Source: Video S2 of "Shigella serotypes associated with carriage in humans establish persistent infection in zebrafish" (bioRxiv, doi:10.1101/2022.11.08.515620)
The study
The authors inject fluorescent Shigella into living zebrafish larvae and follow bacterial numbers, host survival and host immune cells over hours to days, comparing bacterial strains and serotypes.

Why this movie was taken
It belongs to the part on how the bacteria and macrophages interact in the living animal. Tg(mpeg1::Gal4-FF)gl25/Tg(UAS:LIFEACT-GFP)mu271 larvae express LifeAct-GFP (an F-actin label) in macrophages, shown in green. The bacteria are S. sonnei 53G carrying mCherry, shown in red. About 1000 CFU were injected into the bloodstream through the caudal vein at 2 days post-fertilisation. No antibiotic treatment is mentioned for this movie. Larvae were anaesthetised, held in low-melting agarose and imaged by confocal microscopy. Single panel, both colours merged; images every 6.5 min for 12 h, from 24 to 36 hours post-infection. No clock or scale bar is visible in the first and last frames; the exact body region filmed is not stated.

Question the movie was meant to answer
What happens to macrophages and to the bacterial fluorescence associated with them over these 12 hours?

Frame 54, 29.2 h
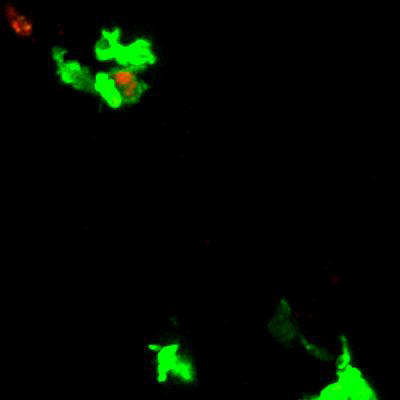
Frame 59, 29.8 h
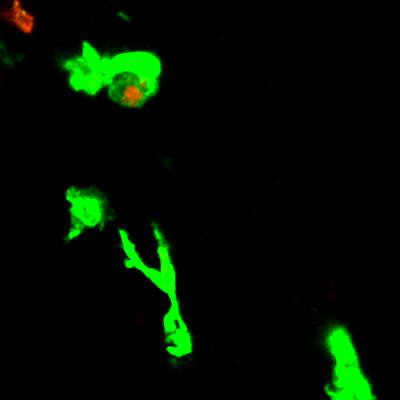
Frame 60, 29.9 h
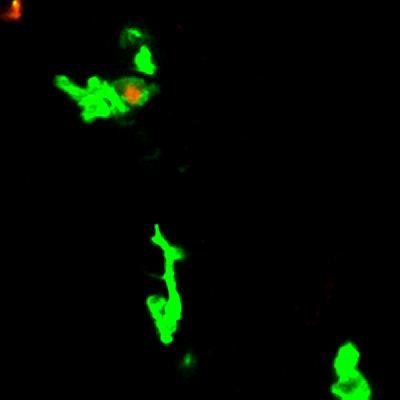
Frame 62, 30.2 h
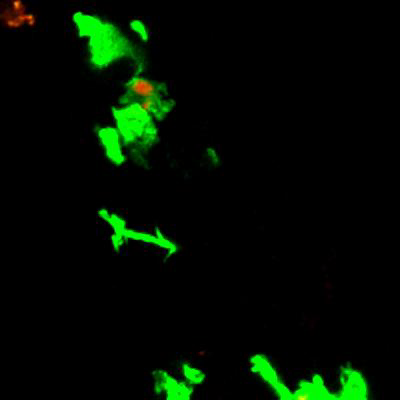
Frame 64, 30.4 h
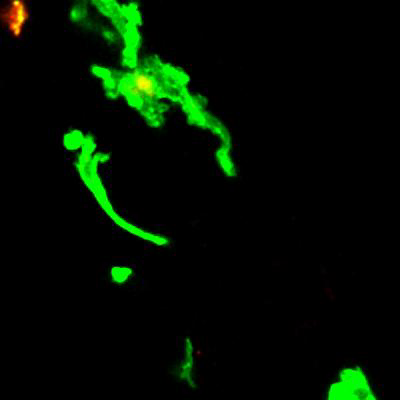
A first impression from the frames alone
Neighbours repeatedly cap or cover the infected macrophage, then let go without taking the main cargo. Seen: close overlap or wrapping at 29.1, 29.4-29.8, 30.1-30.4, 31.8, 32.9-33.2 and 33.6-33.9 h. Each time the neighbours separate, sometimes within one frame, and the mass remains in a dim cell like the original host. Known: macrophages engulf dying cells, while live cells show 'don't eat me' signals. Inference: this may be aborted engulfment of a living infected cell, inspection or nibbling, or crowding in a tissue corridor.

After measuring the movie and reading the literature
Crowding macrophages leave an infected neighbour's bacteria behind
In one living zebrafish larva, bright macrophages pressed against or overlapped one macrophage carrying Shigella, mostly during a single three-hour stretch, and moved off leaving its bacteria in place; whether they were inspecting it or only crowding past is not settled.

Two limits come first. There is no depth, no death marker and no second colour for neighbours, so engulfment, inspection and overlap cannot be told apart. And the stricter unloaded-cell control, run on re-check, went against simple crowding. All of this is one host in one larva.

What is seen. A dim, mobile macrophage carrying a red bacterial mass moves from lower right to upper left and settles. Brighter macrophages form caps and side contacts in frames 45-60, overlap it at 53, 63-65 and 84-86, and leave. Contact is unbroken from frame 40 to 67, about three hours, then brief until 92, then absent. The finding's many episodes are thus mainly one long bout.

Cargo. After 9 of 9 bouts the main mass is still there; after-to-before ratios run from 0.90 to 1.19, within ordinary variation (0.82-1.23). Two of the nine show a 9-10% fall that noise could explain. Bulk transfer is not seen. Small transfer is untested: a faint red spot sits in a bright neighbour at frame 54, and also appears in Fig 3C. The brighter specks at 90-92 probably arrived with their cell, since speck-bearing cells approach from afar at 84-88.

Is the host special? With clean selection, neighbours cover its rim in 27 of 61 detections against 5 of 36 unloaded cells, and heavily in 8 of 61 against 0 of 36. Looser selections gave near-equal rates but included tails of bright cells. The excess belongs to the long bout: 23 of 30 versus 3 of 12. Later it is 4 of 31 versus 2 of 24, though the loaded cell remained. Bright-cell area in the whole field doubled during the bout, while at the site it rose fourfold. Crowding (about 45%) and attraction (about 35%) both remain open. Aborted engulfment (about 5%) has no resolved cup, and the isolated host turns yellow unaided at frame 32.

Source and literature. Fig 3C's 30 hpi panel is frame 54 and shows the capping without comment; Fig S3C plots the retained load. These place frame 1 at 24.0 h. Video S1 cannot test repetition; its neighbours lie mostly deeper than the loaded cell but share some planes. The nearest opened work, PMC4786427, shows bacteria passing between live macrophages on contact. What would be new here is only contact without bulk transfer around one loaded cell in vivo.

Conclusion. Contacts in the image and cargo retention are shown for this cell; real touching at every overlap, the cause, and any signal from the infected cell are untested.

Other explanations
A. Attraction to or inspection of the infected cell (about 35%). For: strict control (27/61 vs 5/36), the 3 h bout beginning as the host arrives, conforming caps. Against: the excess is absent in 68-100 and contact ends by 93 although the cargo is undiminished; moving unloaded cells are not matched to a slow host; frames are not independent.

B. Nibbling with small mCherry transfer (about 12%). For: a faint red spot lies inside the bright neighbour at frame 54 (R 55 vs 99th percentile 33 elsewhere in bright green), also visible in Fig 3C; similar spots at 44 and 45 (R 56); brighter specks in a neighbour at 90-92 (R 77-147). Against: no such spot passes detection in frame 55; the frame 54 spot could be cargo above or below; speck-bearing bright cells were already 110-360 px away at 84-88 and appear nearer each frame, though frame 89 is a gap and identity is unproven. Untested below the 11% cargo noise.

C. Aborted whole-cell engulfment (about 5%). For: overlap at 53, 63-65, 84-86. Against: no closed cup resolved; the host outline returns within a frame or two and keeps changing shape. No death marker.

D. Host replaced, or cargo passed and returned (about 3%). Against: a similarly dim cell carries a similar mass before and after; cell identity through overlap is inferred.

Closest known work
Nearest opened: PMC4786427, trogocytosis-associated transfer of Francisella and Salmonella between live macrophages, donor and recipient both intact. Same: brief contact, both cells separate alive. Differs: bacteria are transferred, shown mostly in culture. Left as new: at most, contacts in vivo around one Shigella-loaded macrophage with no bulk transfer.

PMC10582909 (opened): published version of this study; same movie and stable load, contacts not described in the passages returned.

PMC3764221 (opened): S. flexneri in zebrafish; infected macrophages die and neutrophils engulf them. Differs in outcome and scavenger.

PMC6746390 (opened): tethered shuttling of fungal spores from live neutrophils to macrophages. Differs: cargo moves.

PMC12043706 (abstract only): merocytophagy, uptake of bacteria and cytosol from live cells.

PMC4509513 (abstract only): macrophages engulf apoptotic infected macrophages in zebrafish granulomas. Differs: the host here is not engulfed.

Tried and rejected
First cargo tracker lost the cell at frames 21-22 (a jump of over 100 px, fixed landmarks unmoved); later values discarded, gate widened. Host identity across that jump is inferred. Time shifts of +5 and +10 frames gave the same contact rate (63% vs 62%) because the host is nearly stationary; -5 to -30 gave 23-46%. Loose unloaded controls were downgraded: many detections were tails of bright cells. The strict control is cleaner but small; its 5 touching unloaded cases still include such tails, which if removed would widen the host excess. Yellow as a sign of covering: rejected (frame 32). The first speck search skipped 22 px around the host and so missed the frame 54 spot; repeated nearer. Low-threshold specks (R 30-40) match compression noise. Repeated frames: none, every frame differs.

